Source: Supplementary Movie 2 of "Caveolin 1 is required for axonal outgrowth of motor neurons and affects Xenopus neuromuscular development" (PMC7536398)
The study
The authors reduce Cav1L, the full-length Cav1 isoform, in Xenopus laevis embryos with morpholinos (antisense oligonucleotides that block translation or splicing) and examine swimming, muscle and motor neurons.

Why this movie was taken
It belongs to a set testing how tadpoles respond to touch, the escape response. Movies 1 to 3 appear to cover tadpoles injected in one blastomere at the two-cell stage, so that one body side is targeted. This one most likely shows Cav1L morpholino tadpoles, but the file does not say so, nor which morpholino was used; a control group cannot be fully excluded. Three whole, living tadpoles are seen in a single colour view on a dark background. mGFP RNA was co-injected as a lineage tracer, but the paper does not say what the yellow colour here represents. There are no labels, clock or scale bar; exact stage, frame interval and duration are not stated.

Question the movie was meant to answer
How do these tadpoles move when touched, in body bending and in path?

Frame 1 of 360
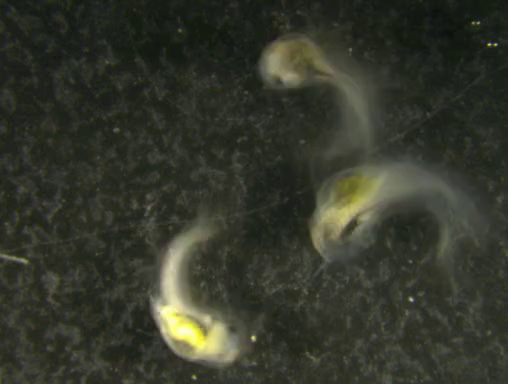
The system is the tadpole's escape circuit and the trunk and tail muscle it drives. In Xenopus tadpoles generally, skin sensory neurons report a touch to the hindbrain and spinal cord, whose motor neurons release acetylcholine onto the segmented muscle blocks (myotomes) flanking the notochord. One side contracts while inhibitory neurons crossing the cord silence the other, and alternation passes tailward as a swimming wave. Straight swimming therefore needs both sides to pull with matched strength and timing.

Caveolin-1 is a membrane scaffold protein. If these are one-sided Cav1L morphants, the movie asks whether weakened nerve or muscle on one flank leaves the other poorly opposed, producing persistent bends or circling.

All three tadpoles are already strongly curved, the lowest into a C shape from trunk to tail. The smeared tails, clearest in the middle animal, suggest muscle is contracting now and moving the tail faster than the exposure can freeze. One frame cannot separate an active bend from a fixed curvature of the axis, nor show whether touch started it. The belly signal is strongest in the lowest animal, but yolk-rich gut could contribute, so it does not identify the injected side.

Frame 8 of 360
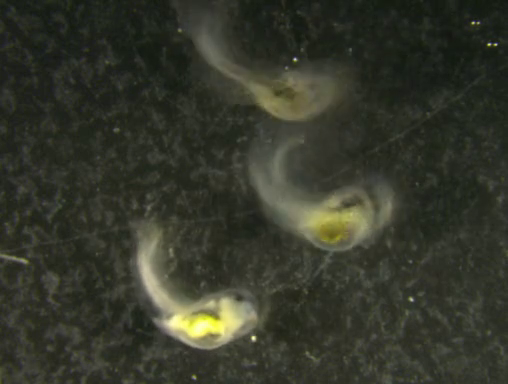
Two of the tadpoles are turning instead of swimming forward, which suggests that bending biased to one side is producing torque rather than forward thrust. The upper animal swings its head through roughly a half turn and the middle one through about 140 degrees, while the lowest pivots much less. All three rotate in the same sense, each with its concave side on the inside of the turn, and no clear reversed bend appears.

The middle tadpole's tail is smeared into several positions, so its myotomes are still contracting, but the smear lies on one side of the body axis. The upper tadpole nearly straightens mid-turn and bends again, so its curvature is at least partly active. The lowest keeps a sharper curve that opens slightly, leaving room for fixed axial curvature.

A weakened opposite flank, as proposed for one-sided morphants, would fit, but so would a normal turn. Fast opposing strokes could also merge within one blurred exposure, and no touch is visible.

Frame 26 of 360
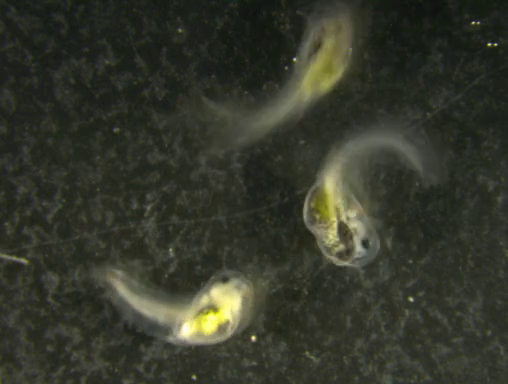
The upper and middle tadpoles are now circling, so their bias toward one side persists beyond the single turn a normal escape usually makes before straight swimming. The upper animal completes a loop in about 15 frames, partly out of view, and begins another. The middle one turns through roughly 250 degrees almost on the spot, fastest at first, with its tail still hooked inward.

Their blurred tails show that the motor circuit is still driving muscle, and the upper animal's progress around its loop means it gains some thrust. Probably both flanks are still being activated, but strokes toward the inner side dominate; weaker muscle or neuromuscular transmission on the outer flank could do this, as could unequal spinal or balance-organ drive. All three share one turning direction, as same-side injection would predict, though the injected side is not shown.

The lowest tadpole opens its tail, whose outline sharpens as it does so, then bends and blurs again toward the same side while pivoting. Part of its curve is therefore active. Even at its most open, the nearly straight tail still meets the trunk at about 45 degrees, so a fixed part may remain.

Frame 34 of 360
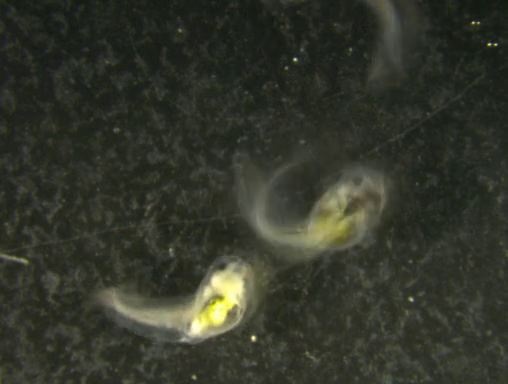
The middle tadpole turns through roughly another third of a circle. It rotates slowly at first, then much faster while its tail stays hooked inward. This change of pace suggests that its motor circuit is delivering bursts of muscle activity rather than holding one steady contraction. Its tail is smeared between a tight hook and a more open position, both on the inner side. The outer flank may therefore contract too weakly to carry the tail across the midline, though elastic recoil or water drag could also reopen the hook.

The upper tadpole's partly straightened tail gives it more thrust, and it swims mostly out of view. Its remaining tail still curves toward the same side, so the bias persists during forward travel.

The lowest animal pivots slightly in the shared direction with little change in trunk-tail angle. Sustained contraction or a partly fixed curve could hold that bend, so some axial deformity remains possible despite its earlier flexing.

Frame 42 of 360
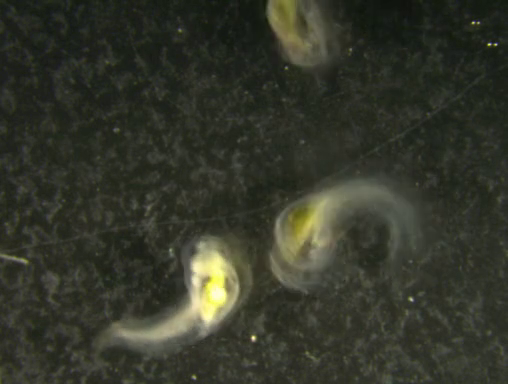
The same-sided bias persists in all three tadpoles. The middle one turns a little more than half a circle, almost on the spot, while its tail keeps hooking inward. Its blurred tail shows that muscle is still contracting, but no stroke visibly carries it across to the outer side. Much of the force therefore goes into torque, probably because the outer flank contributes too little counter-bending, whether from weak muscle, poor transmission or unequal spinal drive.

Its turning is fairly even here, and some neighbouring frames are duplicates, so the change of pace noted earlier is weak evidence for bursts of motor activity.

The upper tadpole's head reappears facing roughly opposite to its departure, so it has rounded a wide arc in the shared direction. It still gains more thrust than the middle animal. The lowest pivots about 30 to 40 degrees the same way with its trunk-tail bend nearly unchanged, which leaves held contraction and partial axial deformity unresolved.

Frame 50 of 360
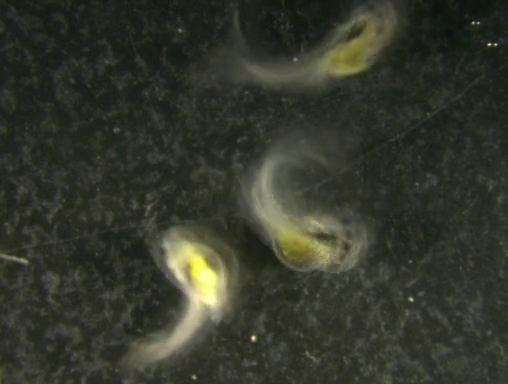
All three tadpoles keep their shared turning bias, and the upper one shows that this bias can build actively during forward travel. As it swings its head through roughly 110 degrees, the visible tail goes from nearly in line with the trunk to a broad inward arc. Muscle on the inner side is probably shortening to steer it, while the animal still gains enough thrust to advance.

The middle tadpole pivots about a quarter turn with its tail hooked and smeared inward, and still makes no visible counter-stroke. The lowest turns perhaps 30 degrees with its trunk-tail bend almost unchanged, so held contraction or partial deformity remains possible.

In the upper and middle animals the gut lies toward the outside of the bend and the dark head and back pigment toward the inside, so both may be rolled. My earlier left-versus-right flank reading therefore needs caution: part of the curve could be dorsal, and poor balance control could contribute.

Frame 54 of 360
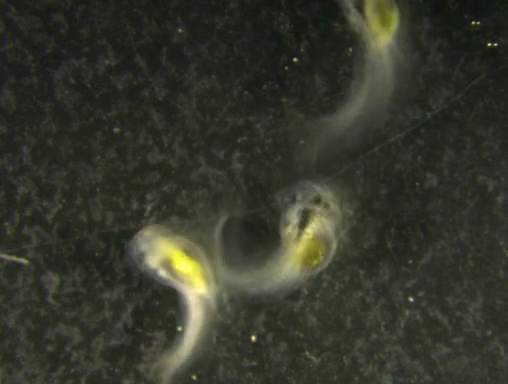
The shared turning bias continues, and the upper tadpole again relaxes its bend without leaving the curved path. Its hooked tail opens into a shallow inward arc as it turns perhaps 45 degrees and its head moves out of view. This easing could come from outer-flank muscle, but passive recoil or drag on the moving body would look similar, and the blurred tip shows no clear counter-stroke.

The middle tadpole pivots roughly 80 degrees, still converting much of its tail force into rotation. Its tail stays bent inward while more of the top of its head comes into view. Its roll therefore seems to vary, and a purely dorsal bend becomes less likely.

The lowest animal does more than pivot: it also slides headward by nearly a quarter of its head-and-trunk length. Its trunk turns about 15 degrees and its tail about 30, so the bend opens a little. Weak strokes of its own could push it forward, but its neighbour's tail sweeps close to its trunk, so water flow or contact could do the same, and no abrupt touch response is visible.

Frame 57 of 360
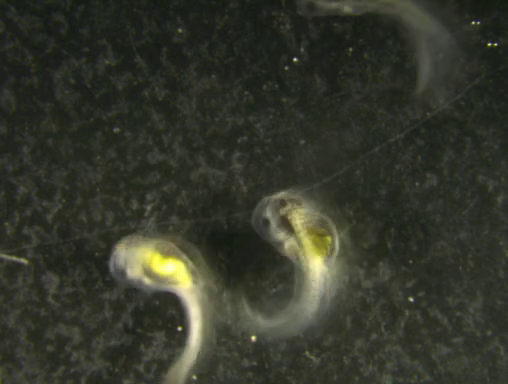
The tadpoles' one-sided bending continues, and the middle animal now shows more clearly which way it bends. It pivots about 50 degrees in the shared direction with its tail still hooked inward, while the pigmented midline of its back comes into clearer view between an eye on the inner side and the gut on the outer. Seen obliquely from above, the curve has a sideways part, probably toward its left flank, so the idea of a purely dorsal bend weakens. The off-centre gut still suggests some roll, so poor balance control remains possible.

The upper tadpole's trunk and tail tighten from a shallow arc to roughly a right angle as its head turns out of view. Inner-flank shortening has probably returned after the easing, again without a visible opposite bend.

The lowest tadpole pivots about 15 degrees and keeps gliding headward, by nearly another quarter of its head-and-trunk length, its fastest advance so far. Its tail is only lightly blurred, so it is probably not beating strongly; weak strokes, momentum or water pushed by its neighbour could all carry it.

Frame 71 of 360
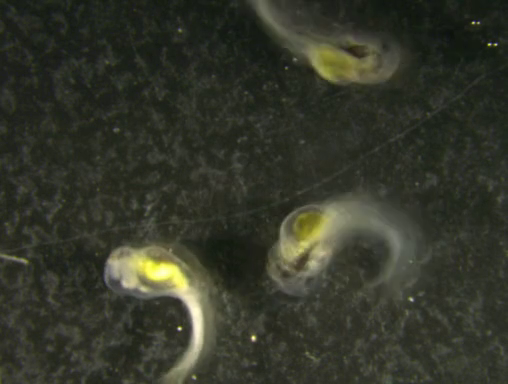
The middle tadpole's motor circuit now seems to act in phases, each biased to the same side. Its turn slows as the tail opens into a shallow arc and briefly becomes sharp, then resumes as the tail blurs and hooks inward again, for a total pivot of about 120 degrees. Inner-flank muscle therefore probably eases and then contracts again, which revives the idea of intermittent bursts. The tail opens without visibly crossing the midline, so recoil or weak outer-flank contraction could explain it. More of the spotted flank and gut comes into view, with the dark back toward the inside, so the animal is rolling and a dorsal part to the bend is possible again.

The upper tadpole leaves view and returns, reversing its heading in the shared direction. Its curved tail still gives it enough thrust to circle.

The lowest pivots only about 10 degrees, its bend held and its tail sharp. Its turning slows as its neighbour's tail moves away, so water flow may have driven part of its earlier pivoting.

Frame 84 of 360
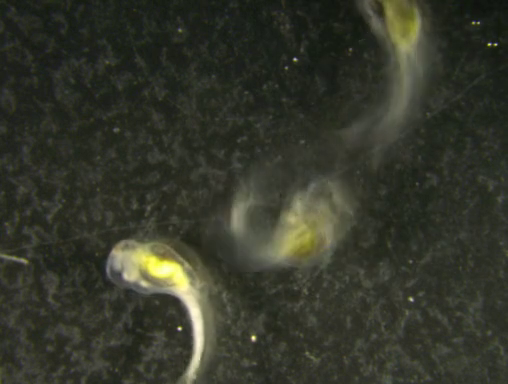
The middle tadpole's motor system drives another strong one-sided turn, and its speed peaks at the end. The animal rotates through roughly 150 degrees or more in the shared direction, its tail hooked inward throughout. Only in the last view do head and gut smear along with the tail, so this acceleration is better supported than the earlier pace changes, which duplicated frames made uncertain. Inner-flank muscle is probably contracting in a stronger burst. The upper tadpole's tail tip sweeps close beforehand, so contact or moving water could have boosted the response, but the turn was already under way.

The upper tadpole steers through about a quarter turn while advancing out of view. Its tail opens from a deep inward arc to a shallower one without clearly crossing the midline, so outer-flank contraction and passive recoil remain indistinguishable.

The lowest keeps its bend, with only slight tail shifts and almost no pivot. Its stillness beside this vigorous neighbour weakens my suggestion that water flow drove its earlier turning.

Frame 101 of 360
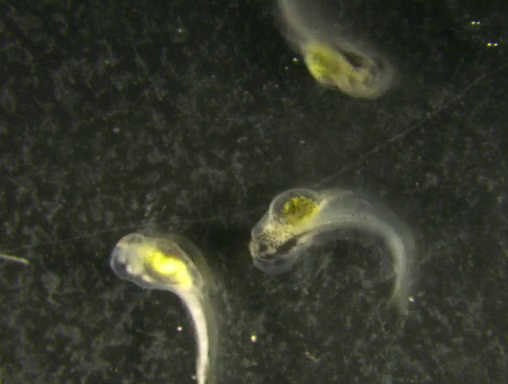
The middle tadpole's burst of motor activity ends, and the animal stops without straightening. It turns about 160 degrees in the shared direction, mostly early on, then almost halts as its tail opens into a broad inward arc and head, gut and flank pigment become sharp. Its trunk muscle has probably stopped beating, so this is good support for intermittent bouts. The bend that remains suggests that active strokes add to a lasting curve, from residual inner-side muscle tone or a partly deformed axis. At this near-rest the dark back lies on the inside and the gut on the outside in an oblique view, so the bend probably has a dorsal as well as a sideways part.

The upper tadpole rounds a loop of well over half a circle, leaving and re-entering view, so its circuit keeps driving biased swimming while its neighbour pauses. The lowest barely pivots, but late on it opens its tail with a sharp outline to about 45 degrees from its trunk, much as it did early in the movie. It shows no obvious escape response as the middle animal's tail sweeps near it, though contact is not clear.

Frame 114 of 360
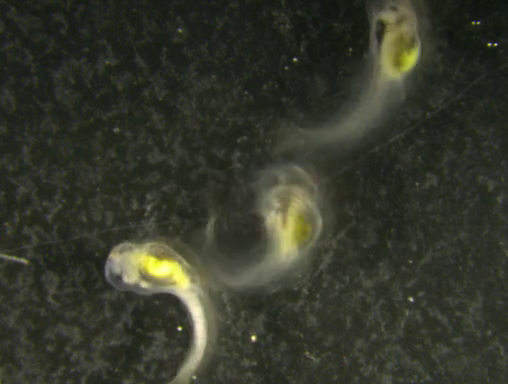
The lowest and middle tadpoles contract again almost together, both toward their usual inner side, the lowest about one frame earlier. The lowest flexes its tail quickly from its opened posture, blurring as the trunk-tail bend deepens from about 45 to 75 degrees, then settles back with a sharper outline at its usual bend of about 60 degrees, with only slight pivoting. Its muscle can therefore still shorten actively, so a purely fixed curve is unlikely, although some axial deformity could remain. A shared disturbance in the water may have triggered both animals, but coincidence is possible and no touch is visible.

The middle tadpole leaves its pause and turns through more than half a circle, almost on the spot. Its tail smears between a tight hook and a more open arc, both on the inner side, so repeated strokes probably act on top of a lasting bend. This restart strengthens the case for intermittent swimming bouts.

The upper tadpole turns roughly 120 degrees while advancing. Its tail opens near the end without clearly crossing the midline, which weak counter-bending, drag or strokes hidden by the blur could all explain.

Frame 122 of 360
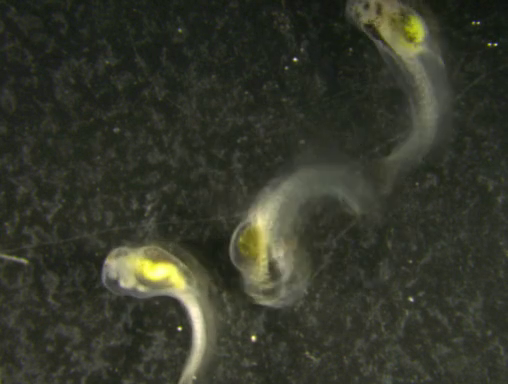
The middle tadpole's renewed bout is still running, and its motor output still becomes rotation: the animal turns through about half a circle almost on the spot. Its tail opens to a shallow arc early in the turn, then curls back into a deep inward hook and stays blurred. Inner-side muscle is therefore probably easing and recontracting within one bout, and no stroke visibly crosses the midline. The gut still bulges on the outside of the bend, which again supports roll and a dorsal part to the curve.

The upper tadpole seems to be winding down. It pivots about 40 to 50 degrees in the shared direction with little forward travel, while its tail sharpens but remains curved inward. As in the middle animal's earlier pause, some bend may outlast the active strokes.

The lowest tadpole again opens its sharp tail to about 45 degrees from the trunk for a few frames, then flexes it back with a blur while its trunk barely turns. This looks like a stop and restart of its own muscle activity, though water moved by its neighbour's nearby tail could contribute. The repeated return to one open angle hints that this angle is its resting curve.

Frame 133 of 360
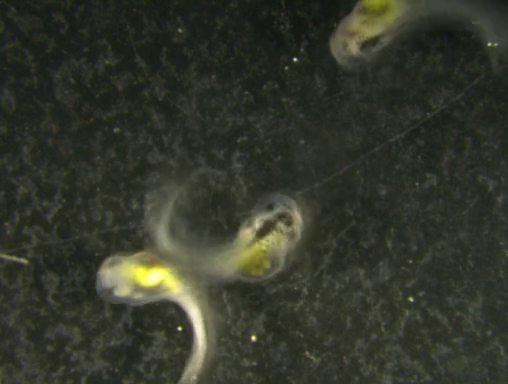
The upper tadpole's motor circuit is driving turning again, so what I called winding down was at most a brief lull. Its heading changes little at first, then swings on to a total of about 80 degrees in the shared direction. The tail blurs strongly by the end but stays curved inward, so renewed muscle activity still works within the same bend.

The middle tadpole's bout continues through roughly 120 degrees with little net travel. Its tail smears among several inward hooks without a visible outer-side stroke, which again suggests weak counter-bending, though very fast strokes could be missed.

As it turns, its tail base sweeps against or over the lowest tadpole's back. That animal is displaced away from the tail by about a tenth of its head-and-trunk length while its trunk-tail angle hardly changes, more like a passive push than its own contraction. If they touched, no escape response has appeared yet; delayed or weak sensory or motor drive is possible, but the contact came too late here to judge.

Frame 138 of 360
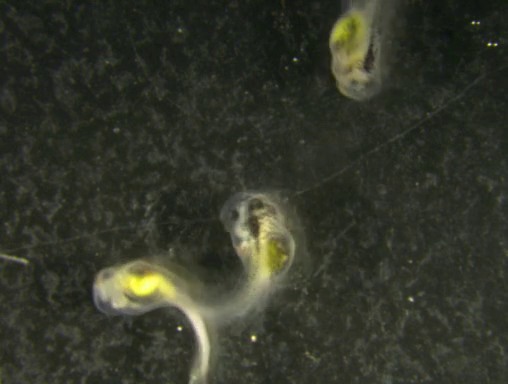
The middle tadpole slows and its deep hook unfolds, so its inner-side contraction is probably easing. It turns about 45 degrees in the shared direction while its tail opens into a broad arc, still without crossing the midline. Head and flank pigment sharpen although the tail stays blurred, so its bout may be weakening but has not clearly ended. The pigmented back shows between an eye on the inner side and the gut on the outer, so the bend now looks largely sideways and the roll is again changing.

Its tail keeps sweeping across or over the lowest tadpole's trunk. That animal only pivots about 10 degrees, with its tail bend kept and no fast flexion. The missing escape response is now better supported, though actual contact and elapsed time are uncertain, so a sensory or motor deficit cannot be inferred.

The upper tadpole turns about 40 degrees and advances as its visible trunk and tail base nearly straighten, again turning muscle force into some thrust.

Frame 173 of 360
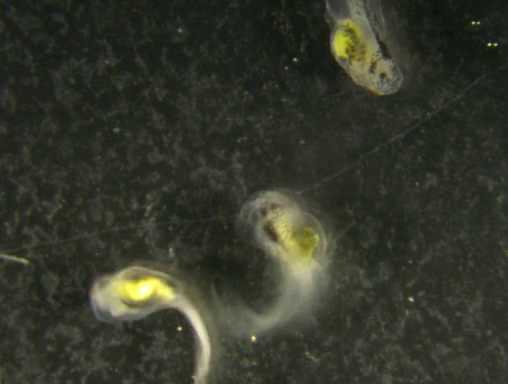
The middle tadpole's motor circuit pauses and restarts within this interval. The animal first turns through slightly more than three-quarters of a circle in the shared direction, almost on the spot. Its heading then stalls and its tail sharpens into a broad inward arc for several frames, so its beating has probably stopped. Next the tail blurs and curls into a tighter inward hook, and the head swings about another 80 degrees. Inner-side muscle probably recontracts first and rotation follows, still with no visible stroke across the midline. A bend held without blur again suggests a curve that outlasts the strokes.

The upper tadpole turns briefly, then stops and stays sharp for most of the interval. Its visible trunk and tail base are nearly straight, so any lasting curve there is slight and its earlier bends were probably largely active. The rest of its tail is out of view.

The lowest keeps its bend and barely pivots. Near the middle of the interval its tail sharpens and opens to about 45 degrees, then flexes back with its tip blurred into two limbs, as when a fast beat is caught at both extremes. Weak beating has probably stopped and restarted. No clear delayed escape response follows its neighbour's tail sweeps, though contact remains uncertain.

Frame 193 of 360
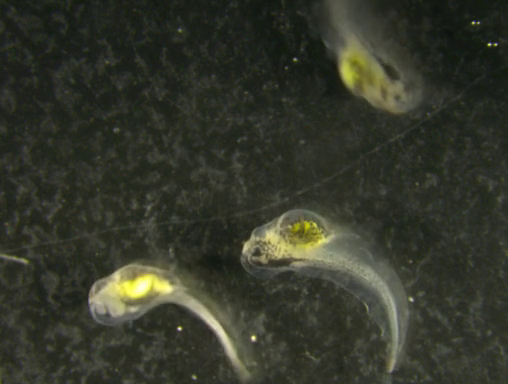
The middle tadpole's swimming bout ends after a final turn of about 60 degrees in the shared direction, and its body stays bent once its muscles stop beating. The resting animal lies nearly on its side, with its pigmented back and dorsal fin along the inside of the curve and its gut outside. The lasting bend is therefore largely dorsal, whatever sideways part the swimming strokes add. Left-right muscle imbalance alone explains this poorly; sustained dorsal muscle tone or axial deformity probably contributes.

The lowest tadpole beats its tail in small, rapid strokes that do not move its trunk: through most of the interval its tip is smeared or split into two limbs. At the end the tail swings open by roughly 30 degrees and its outline sharpens, with its neighbour motionless, so water flow from that animal is an unlikely cause. Its beating has probably just stopped, and part of its curve therefore depends on muscle activity.

The upper tadpole remains still, then its tail blurs as it advances slightly and turns about 10 degrees, so its motor circuit restarts. No touch is visible.

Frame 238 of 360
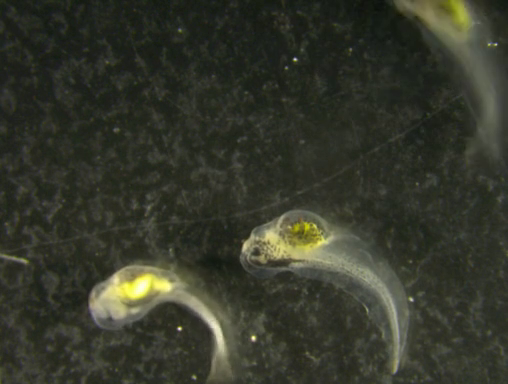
The upper tadpole's restarted motor circuit drives sustained circling: it completes about one and a half loops in the shared direction. It comes back to nearly the same posture and heading after about 30 frames. Its tail blurs but stays curved inward, so it gains thrust without straightening its path. Too little outer-side counter-bending could do this, but its dark back lies inside the loop and its gut outside, so a dorsal bend, roll or poor balance control could also contribute.

The middle tadpole rests throughout with its curve unchanged. A bend that persists this long without beating makes axial deformity more likely than residual tone from its last bout, although steady tonic contraction remains possible.

The lowest tadpole first holds its opened tail still and sharp, at about 45 degrees to its trunk. It then flexes abruptly to about 75 degrees, and its tip stays blurred into two limbs for most of the remaining interval. Its motor circuit has therefore restarted weak, rapid beating, and the late unfolding was a pause between bouts. The trunk barely moves, so these strokes give little thrust. With its nearest neighbour still, its own muscle most likely drives them, and they deepen a curve that is already there at rest. No touch is visible.

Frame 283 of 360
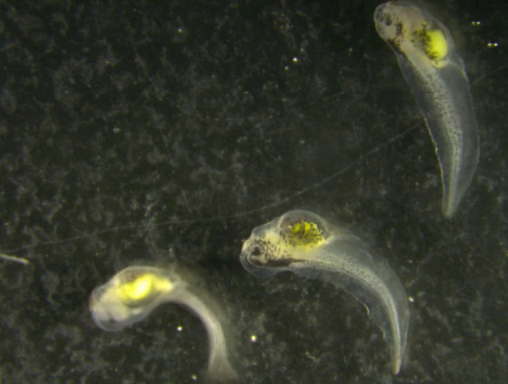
The upper tadpole's swimming bout ends after about one more loop in the shared direction, and its active bend eases as the muscle stops beating. Its back stays inside the loop and its gut outside while it swims. It then slows, its tail unhooks partly, and its outline sharpens; one small inward flick of the tail follows before it settles. The whole body is now visible at rest: it lies largely on its side with a shallow curve toward the back. That completes my earlier view of a nearly straight trunk. A modest dorsal bend outlasts its strokes, so muscle activity probably deepens a resting curve, milder than the middle animal's.

A dorsally curved animal swimming on its side would circle even with matched left and right muscle, so I leaned too heavily on weak outer-flank counter-bending. Young Xenopus tadpoles normally rest on their sides (PMC8794055), so this posture alone does not prove a balance defect.

The middle tadpole stays still with its curve unchanged, further favouring axial deformity. The lowest keeps beating: its tail tip remains smeared or split into two limbs while the trunk stays in place, so its strokes continue but give almost no thrust. No touch is visible.

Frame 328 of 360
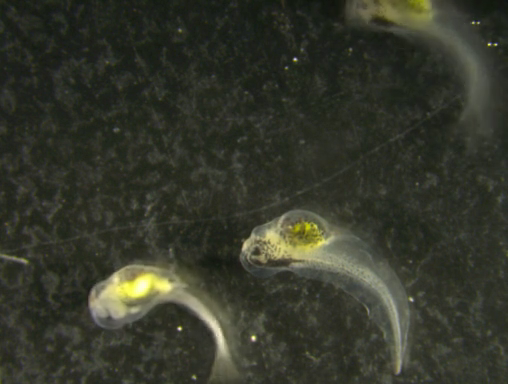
The upper tadpole's motor circuit restarts after a rest, this time in short bursts. Its tail first smears between its resting line and a tighter inward hook. The animal then advances, turns perhaps 20 degrees in the shared direction and pauses with a shallow curve much like the one it rested in before. By the end its head and tail blur again as the bend deepens and it turns further out of view. This return to a similar shape strengthens the idea that strokes add to a mild resting curve.

The first strokes begin while it lies largely on its side and carry the tail toward its back. Dorsal-biased contraction or body twist could do this. Ordinary left-right strokes would then run partly along the line of view, so I gave too much weight to the missing counter-strokes.

The middle tadpole remains still with its larger curve unchanged, again favouring axial deformity over muscle tone. The lowest's tail tip is still blurred, often into two limbs, so its weak beating goes on without pause and without moving the trunk. No touch is visible, so the upper animal's restart may be spontaneous.

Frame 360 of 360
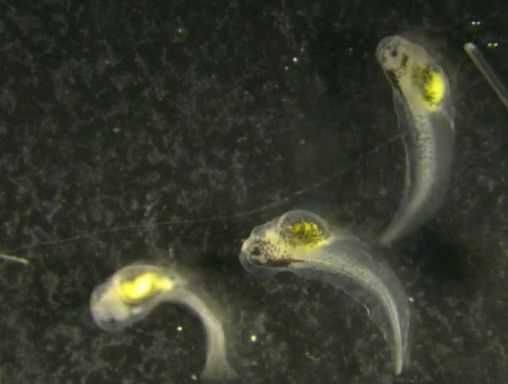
The upper tadpole's motor circuit completes one more bout, swinging the animal through roughly three-quarters of a loop in the shared direction. It then stops as its deep bend eases to a shallow dorsal curve with a sharp outline. It again rests on its side, back inside the loop and gut outside, which supports active bending on top of a mild resting curve.

The lowest tadpole stops beating for a few frames: its tail opens and shows one sharp outline, then flexes back and blurs toward the usual side. Even when open and nearly straight, the tail meets the trunk at about 45 degrees, the same angle as in its earlier pauses. This animal therefore probably also has a lasting axial bend, which beating deepens.

The middle tadpole keeps its curve and does not respond as its neighbour's tail ends beside or over its trunk, though contact is uncertain.

A thin rod, probably the touch probe, enters as the upper animal stops. As it nears, that animal pivots about 20 degrees and its tail flicks slightly, but the rod does not visibly touch it. The main bout may thus be spontaneous, and touch sensitivity remains untested here.

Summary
In Xenopus tadpoles generally, spinal motor neurons release acetylcholine onto segmented trunk and tail muscle, and alternating left-right contraction makes a swimming wave. Here muscle activity became mostly turning, in one shared direction. The upper animal circled with some thrust (frames 8 to 138), rested with a nearly straight visible trunk (about 141 to 190), and circled again for about two and a half loops (to about 260). It rested, then restarted in short bursts and made roughly three-quarters of a loop before stopping (297 to 350). The middle animal made more than six turns almost on the spot, pausing near frames 98 and 163, and rested from about 185 with its curve unchanged. The lowest pivoted about half a circle and advanced a little by frame 60. From about 178, when its tail tip stays in view, it beat its tail weakly and almost without travel, apart from brief pauses. Muscle activity deepened the bends, but all three animals kept a curve when beating stopped, mainly dorsal in the upper and middle ones. Probably axial shape and active strokes together produced the circling; unequal flank drive remains possible.

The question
The movie partly answers it. Bending was strong and always toward the same side, and paths were loops or on-the-spot rotations instead of sustained straight swimming (frames 8 to 26, 101 to 173 and 193 to 260). The lowest animal hardly travelled. Response to touch is not answered: no probe contact is visible, and a probable probe enters only as the last bout ends (about 350 to 360). The cause is also unresolved. I first favoured weak outer-flank muscle, but the resting curves (193, 283, 360) and side-lying posture could produce circling without it. Conversely, in another movie of this set a tadpole without an obvious strong body curve also loops repeatedly, so a resting bend is not required. The groups in the other movies are unlabelled. Without an identified control, a known injected side or a confirmed morpholino, the movement cannot be assigned to Cav1L loss.

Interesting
First, a curve outlasts beating in all three animals. In the lowest, the tail opened to the same 45 degrees or so from the trunk whenever it sharpened (near 15, 99, 116, 151, 197 and 345). Tadpoles resting in the set's other movies are mostly straight. This could reflect notochord or myotome defects, or steady muscle tone. I am confident of the curve, not its cause; anaesthesia should abolish tone but leave deformity, and histology could locate it.

Second, the lowest animal beats for long periods while its trunk stays put (178 to 341, except 194 to 199). Its rhythm-generating circuit therefore seems to work, while thrust fails, perhaps from weak muscle, poor transmission or the bent axis. The upper animal also starts bouts without visible touch (191, 297), which hatchling Xenopus can do spontaneously (PMC5669369). Confidence is moderate; high-speed video with motor nerve recording would separate rhythm from force.

Third, the lowest animal has few visible pigment spots and the brightest belly signal. It might be delayed, or have received a larger injected dose that also affected pigment cells. Confidence is low: bellies are similarly coloured throughout the set's other movies, so yolk or gut probably contributes much of the signal. Matched staging, filtered mGFP imaging and pigment-cell counts would help.

